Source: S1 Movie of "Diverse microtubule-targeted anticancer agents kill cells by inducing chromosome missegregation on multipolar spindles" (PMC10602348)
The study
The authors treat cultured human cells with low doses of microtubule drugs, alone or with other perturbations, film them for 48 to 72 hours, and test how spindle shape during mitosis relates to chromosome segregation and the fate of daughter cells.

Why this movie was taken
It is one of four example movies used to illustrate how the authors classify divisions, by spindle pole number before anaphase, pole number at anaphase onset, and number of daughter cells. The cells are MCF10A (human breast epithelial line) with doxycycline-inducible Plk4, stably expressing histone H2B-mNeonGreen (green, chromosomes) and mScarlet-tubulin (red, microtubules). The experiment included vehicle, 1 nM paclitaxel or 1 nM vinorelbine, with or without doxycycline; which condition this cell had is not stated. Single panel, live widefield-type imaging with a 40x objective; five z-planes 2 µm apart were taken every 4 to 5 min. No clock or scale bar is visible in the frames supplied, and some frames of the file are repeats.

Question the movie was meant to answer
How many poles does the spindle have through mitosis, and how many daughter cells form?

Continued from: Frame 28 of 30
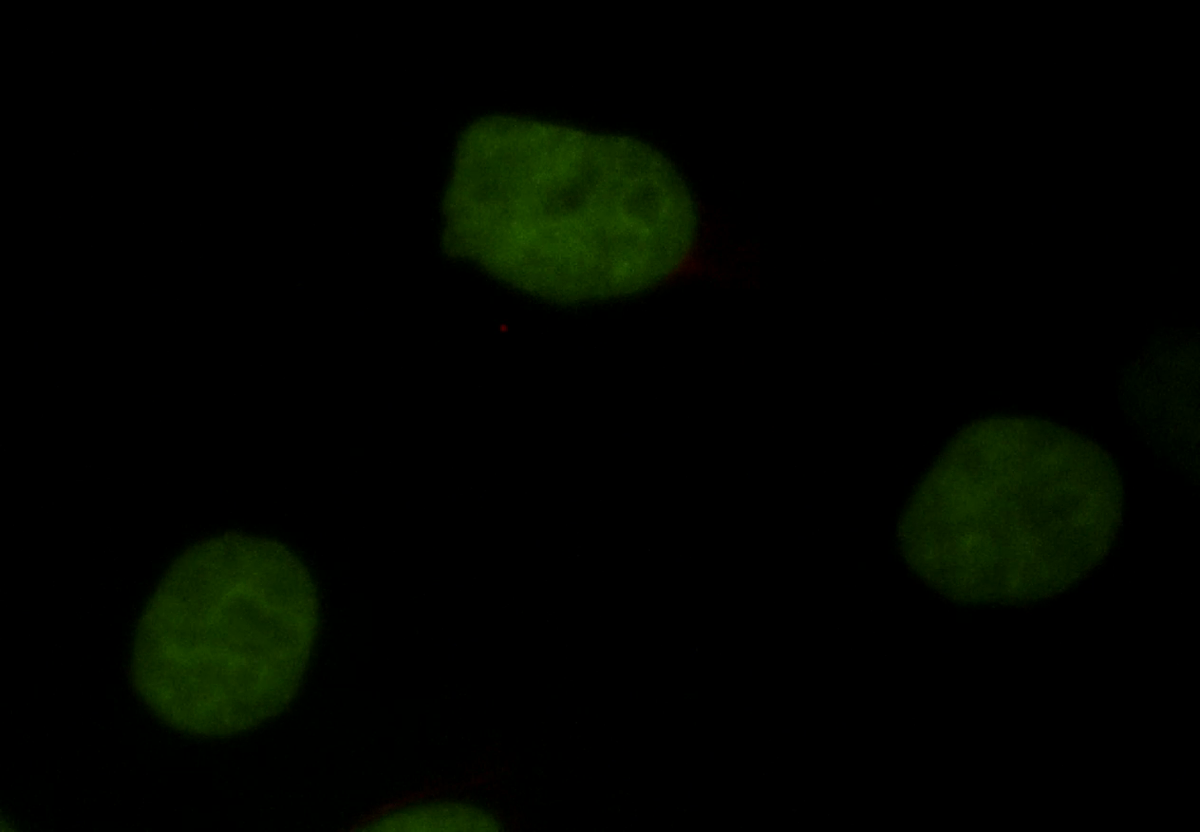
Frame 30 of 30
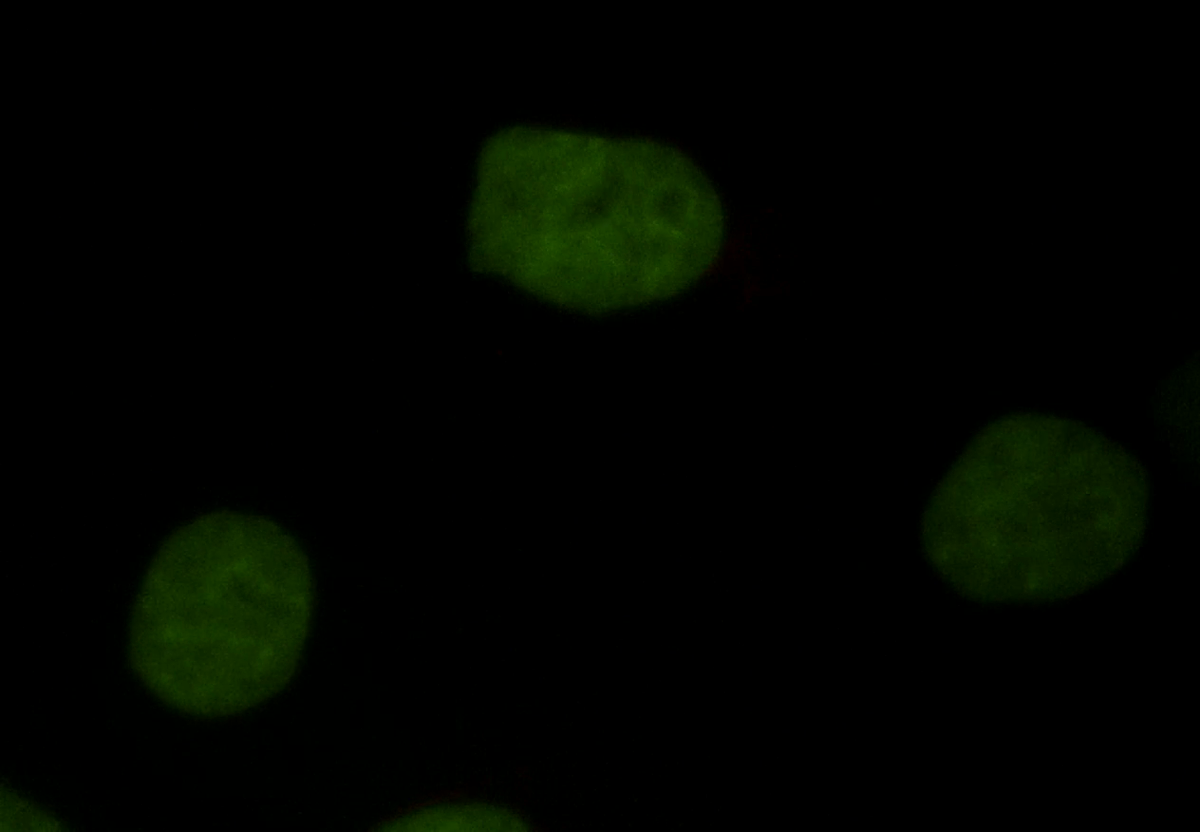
Both sisters end the movie in interphase with their nuclear expansion almost finished. Over roughly 8 to 10 minutes the migrating nucleus, which had been catching up, holds its outline, and the second gains at most a few percent, as expected once early G1 import and decondensation slow. The migrating cell still crawls away from the second after allowing for shared drift, so motility outlasts nuclear growth.

The larger neighbour's tubulin focus fades to diffuse signal again, and the tiny tubulin spot near it almost vanishes, while H2B detail around the migrating cell's probable nucleolus softens. These short changes are probably mostly focal, on top of the neighbour's steady tubulin loss.

The outcome is two daughters from a two-poled spindle: the mother held two poles before anaphase and at its onset, and the chromosomes parted into two groups. Each daughter keeps one nucleus with no obvious micronucleus, and no lagging chromosome stood out in anaphase. Loss or gain of a single chromosome would not be visible, so subtle missegregation remains possible.

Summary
One cell divides on a bipolar spindle and its two daughters rebuild interphase nuclei. Frames 1 to 13 carry the mitosis. Two tubulin foci flank the nucleus at frame 2, individual chromosomes stand out at frame 4, a spindle with two poles forms by frame 5, and the chromosomes align by frame 7. They part into two groups at frame 8, 16 to 20 minutes after frame 4. The cell furrows at frame 9, and a tubulin bridge joins the daughters from frame 10, last faintly visible at frame 13.

Frames 14 to 30 (64 to 80 minutes; no frames are repeats) show early G1. One daughter's tubulin-rich region swings about 60 degrees around its nucleus by frame 16, leaving the former bridge side, as the sisters move apart. The second nucleus expands quickly from frame 16 to about frame 22, then slows. The migrating cell's nucleus lags, opens mainly from frame 21 to 28, then plateaus. Each outline roughly doubles while its H2B dims; the larger neighbour's does not. The migrating nucleus keeps its summed H2B, so its chromatin is spreading over more area. Perinuclear tubulin nearly disappears by frame 24, probably through microtubule spreading together with bleaching or focus, since the neighbour's tubulin also declines throughout. The cells end much farther apart.

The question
The spindle has two poles before anaphase (frames 5 to 7) and two at anaphase onset (frame 8), and two daughters form: a 2 to 2 to 2 division. No third pole or chromosome arm appears, whereas the tripolar example made with the same reporters shows extra poles and three chromosome masses clearly. The two chromosome groups are joined by one bridge and become the two nuclei followed to frame 30, so no third sibling is missing. At frame 3, two tubulin foci over the nucleus accompany fainter patches at its sides, so brief extra foci in prophase cannot be ruled out; centrioles are unlabelled. No lagging chromosome or micronucleus is obvious, but errors of one chromosome would be missed. A bipolar division is what an untreated cell would do, yet it can also occur with drug or doxycycline, so the condition cannot be inferred.

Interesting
1. The sisters expand their nuclei out of step: the migrating cell lags by roughly 10 to 20 minutes. Slower spreading or different nuclear import could explain this. Grossly unequal chromatin inheritance is unlikely, because summed H2B differs by only about 5% between sisters just after division (frames 11 to 12). The second cell's total later falls by about a fifth, for reasons unclear. I am confident of the lag, but not its cause. An import reporter, a cell-shape marker and full z-stacks from anaphase onward would separate these.

2. The migrating cell's tubulin-rich region first slides around the nucleus, away from the former bridge (frames 14 to 16), then turns with the nucleus (frames 18 to 20), ending on its travel side. In MCF10A cells, centrioles often move along the new nuclear envelope during cytokinesis, and some reach the bridge (PMC2893098). The centrosome may be returning from the bridge side and then setting polarity. Confidence is moderate, because centrioles are unlabelled. A centrin marker, faster imaging and dynein inhibition would test it.

3. The larger neighbour's nucleus keeps an angular outline and a small protrusion throughout. This could reflect earlier missegregation, a lamina defect or harmless shape variation. The shape is clear; its origin is a guess. Lamin staining, DNA content and lineage tracing would test it.

